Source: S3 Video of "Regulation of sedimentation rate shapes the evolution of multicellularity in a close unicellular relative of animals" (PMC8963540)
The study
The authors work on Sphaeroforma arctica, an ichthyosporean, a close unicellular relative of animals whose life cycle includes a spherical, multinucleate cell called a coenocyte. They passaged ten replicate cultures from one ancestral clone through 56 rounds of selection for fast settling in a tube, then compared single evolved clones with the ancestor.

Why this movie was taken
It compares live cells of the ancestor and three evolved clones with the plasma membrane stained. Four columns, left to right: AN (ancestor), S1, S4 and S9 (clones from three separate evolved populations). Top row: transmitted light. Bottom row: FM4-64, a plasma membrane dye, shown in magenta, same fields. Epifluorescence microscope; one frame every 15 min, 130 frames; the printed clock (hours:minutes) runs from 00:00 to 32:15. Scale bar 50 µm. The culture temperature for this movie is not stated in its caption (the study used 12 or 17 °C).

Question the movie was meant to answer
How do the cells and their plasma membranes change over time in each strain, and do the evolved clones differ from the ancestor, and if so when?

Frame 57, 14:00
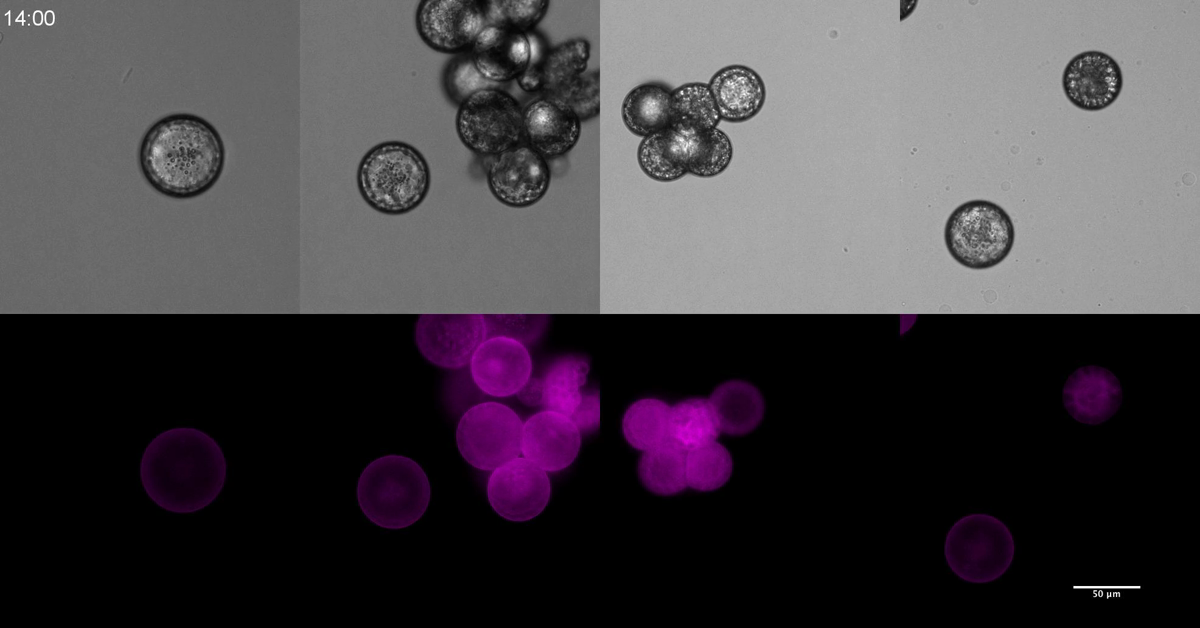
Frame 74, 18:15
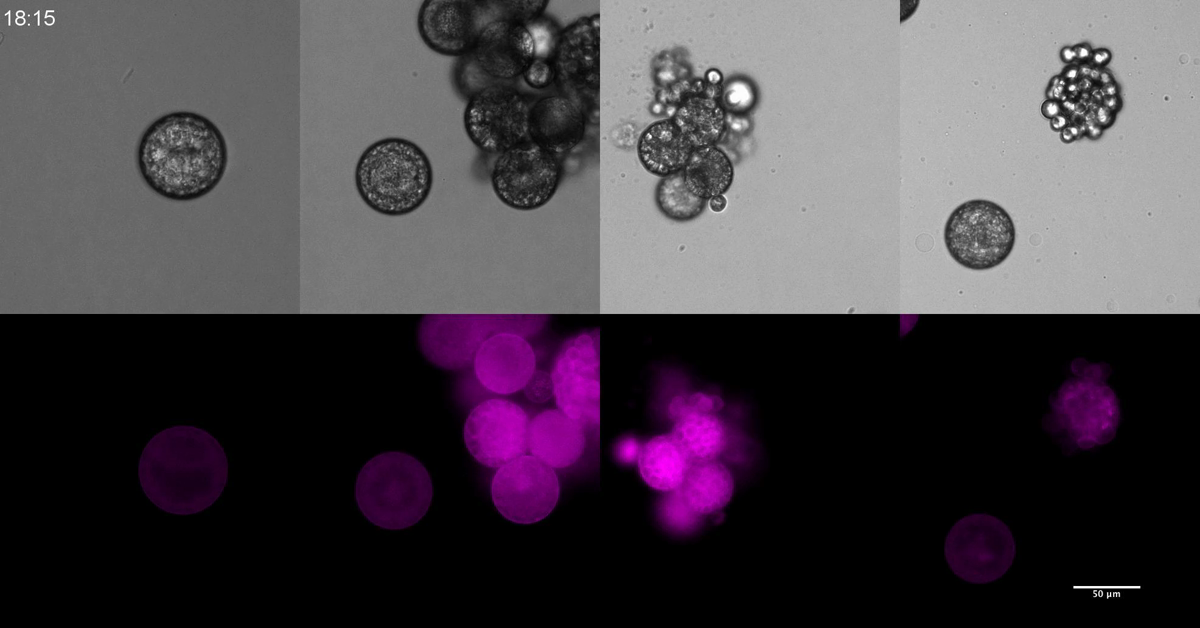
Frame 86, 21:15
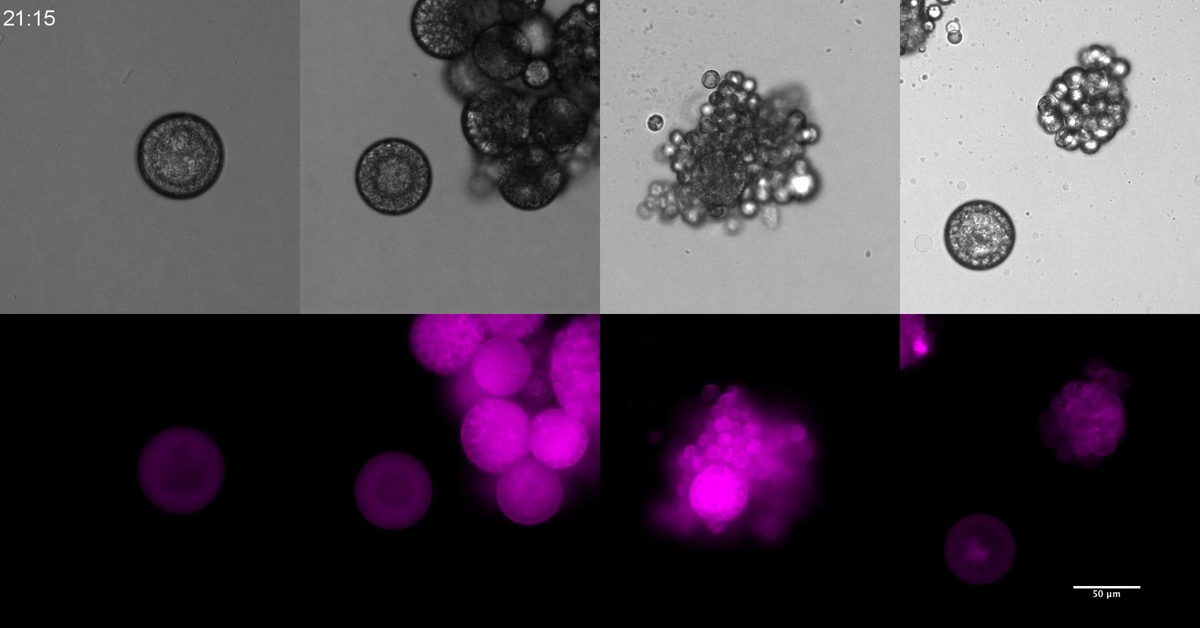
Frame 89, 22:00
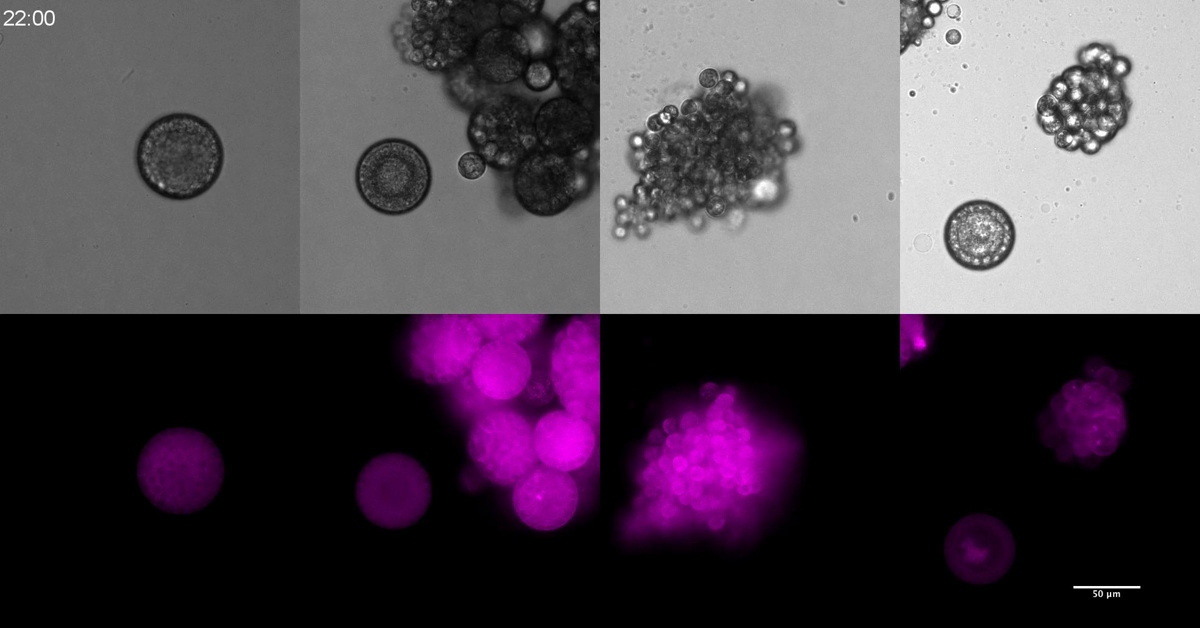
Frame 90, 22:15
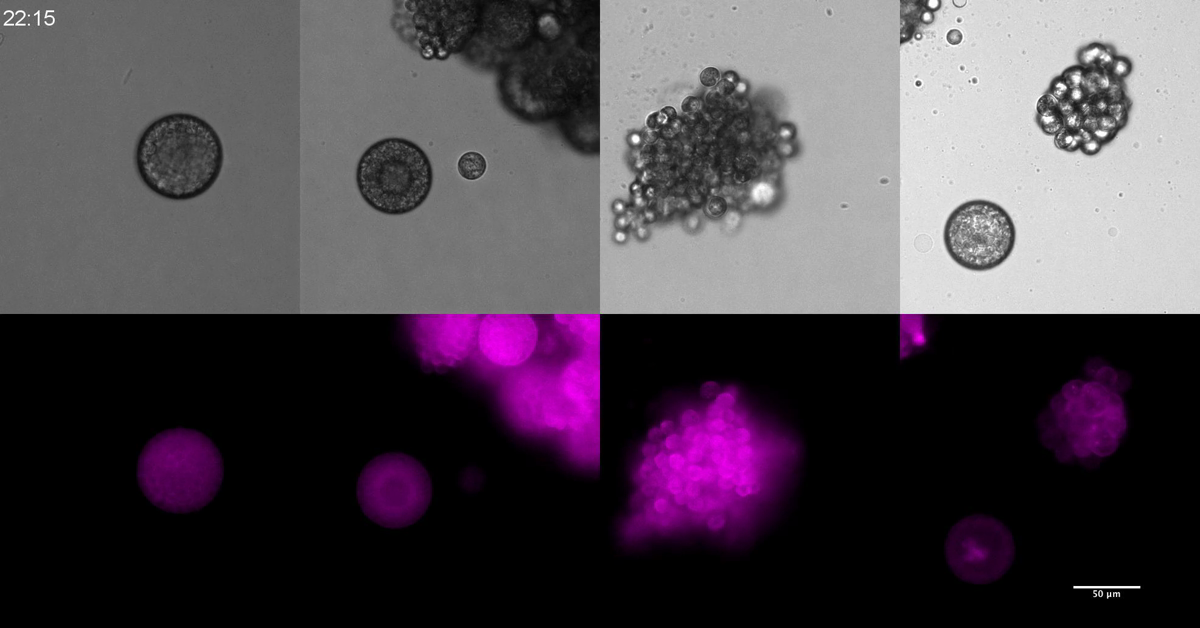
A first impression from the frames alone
The S4 coenocyte that collapsed may have survived and produced the unusually small, freely separating cells. Seen: the dim, free-edged S4 coenocyte shrinks abruptly (about 43 to 33 µm) when its neighbour opens at 15:30. A very bright refractile body then sits on that side of the cluster through the sampled frames to about 22:15. It fades and disappears between 22:45 and 24:00, as about fifteen cells of only 7-8 µm appear singly near it. The notes treated the collapse as damage and the small cells as a separate exception. Inference: they could be one lineage, a coenocyte that lost fluid, became dense and refractile, and still cellularized into undersized daughters that separate. If so, loss of cohesion inside an evolved clone would go with early loss of volume or of neighbour contact, and collapse would not equal death. Identity across the cluster's rotation between 15:30 and 20:15 is not proven.

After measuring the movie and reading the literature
A collapsed mother cell may still have reproduced
In this one movie, one mother cell of an evolved clone lost about half its volume within half an hour as its neighbour burst open, and seven to eight hours later a cell that is probably, but not provably, the same one was replaced by a brood of small daughter cells, two of which were measured growing.

What cannot be tested comes first: this movie has no nuclear or death label and no depth, and the one attempt to close the tracking gap failed. The count is one S4 coenocyte, and the only other collapse found, in S9, did not reproduce.

Sphaeroforma arctica grows as a walled, multinucleate sphere, cellularizes, 'flips', and releases daughters, which in evolved clones such as S4 stay clumped. One S4 coenocyte at the edge of a cluster had stopped growing and showed an inner ring. In the 15 minutes in which its neighbour opened it fell from 42.0 to 34.8 µm, then to 33.6, losing half its volume (second method). Three usable control cells contract at flip too, but far less, and re-swell. In S2 Video an S9 coenocyte lost 47% in one frame and released nothing for 16.5 h.

Afterwards, counting coenocytes and a much lower FM4-64 signal than its siblings identify the shrunken cell with a bright sphere until frame 78. At frames 79-80 the mass reorganises and the detector finds no body; from 81 to 93 it finds exactly one, about 62 µm away, again with low FM4-64. Its brightness is mainly an out-of-focus lens effect. It vanishes at frames 93-95 while the rest of the mass is still, and cells of 7.5 µm appear there. One measured pair enlarged at about the proportional rate of seven ancestral newborns. The haze left behind resolves into a cluster of small cells that holds together, which supports the lineage but contradicts 'freely separating'.

Against this reading: two small cells precede the body's loss, cleavage is never seen, release comes 7 h 45 min after shrinkage, the small cells stop looking dim later, and their size, though below the clear S4 newborns measured here, is within the low tail the paper plots for S4 at 12 °C. Collapse need not explain it, since the coenocyte was already small.

I put the lineage at about 0.55. That collapse caused the small size is untested, and the link to lost cohesion is unsupported. The paper reports small S4 coenocytes and shedding, not this event. The nearest paper opened, PMC6013282, shows that nuclear division is independent of volume and that poor medium gives smaller newborns. What would be new is survival of an abrupt half-volume loss, in one cell, with a gap. It is a lead for an osmotic or puncture test with a viability dye.

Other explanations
(a) The bright body after frame 80 is a different coenocyte (about 0.2). For: undetected at 79-80, 62 µm displacement. Against: other siblings are FM4-64-bright even when out of focus; only one such body exists before and after.
(b) The small cells come from a hidden source under the mass and the body rolled away (about 0.2). For: two small cells precede the body's loss; a pale 15-20 px out-of-focus object nearby vanishes at frames 95-97, though the single ~13.5 µm cell seen from frame 96 fits that object better. Against: no sideways motion of the body; mass still; the haze becomes small cells.
(c) The shrinkage is an exaggerated normal flip (about 0.15). For: right stage, and all three usable control cells dip. Against: size of the drop, no re-swelling or furrows seen, 7 h 45 min to release against 2-3 h. S3D Fig does show S4 post-flip outliers near 5 and 18 h, so a long delay alone does not exclude it.
(d) The daughters are small because the coenocyte was small already (38,800 µm³ before collapse), or are just the low tail of S4 newborns. Not excluded; Fig 3E, Fig 4G and S4I Fig make it quite plausible.
(e) Focus artefact: excluded for the collapse and for the loose cells' size; largely true of the brightness.

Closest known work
Nearest: PMC6013282 (opened, passages read): nuclear cycles run on a timer independent of volume, and poorer medium gives smaller newborns. Same: less cytoplasm, smaller daughters. Differs: slower growth, not abrupt loss.
PMC6855841 (opened, passages read): flip, diameter traces, one cell that flips without release, uneven newborns after microtubule loss, small cells plus a central big cell after blebbistatin. Differs: drugs, no half-volume loss.
PMC13710129 (opened, passages read): furrow-spacing and vesicle defects make released cells variable. Differs: no collapse in the passages read.
PMC8963540 (source): small S4/S9 coenocytes and shedding.
PMC4168977, PMC4309424 (snowflake yeast; abstract openings only).
Left as new, if the lineage holds: one coenocyte that lost about half its volume abruptly and still produced daughters.

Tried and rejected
First automatic tracks of S1, upper S9 and AN locked onto the search limit or background, replaced by an edge fit; S1 before frame 90 stayed unusable. Sizing of S9 loose cells in S2 Video (3.9-15.6 µm) and of clumped S4 daughters (3.8-18 µm) was too noisy to use. FM4-64 dimness is not a unique label: lone coenocytes in other columns look dim, and late small cells are not dim. The volume budget does not discriminate. 'Collapse causes loss of cohesion' was rejected: many of the small cells cohere, and loose cells lie beside S9 clumps from coenocytes with no collapse seen. 'Unusually small for the strain' was reduced to 'low tail' after S4I Fig.

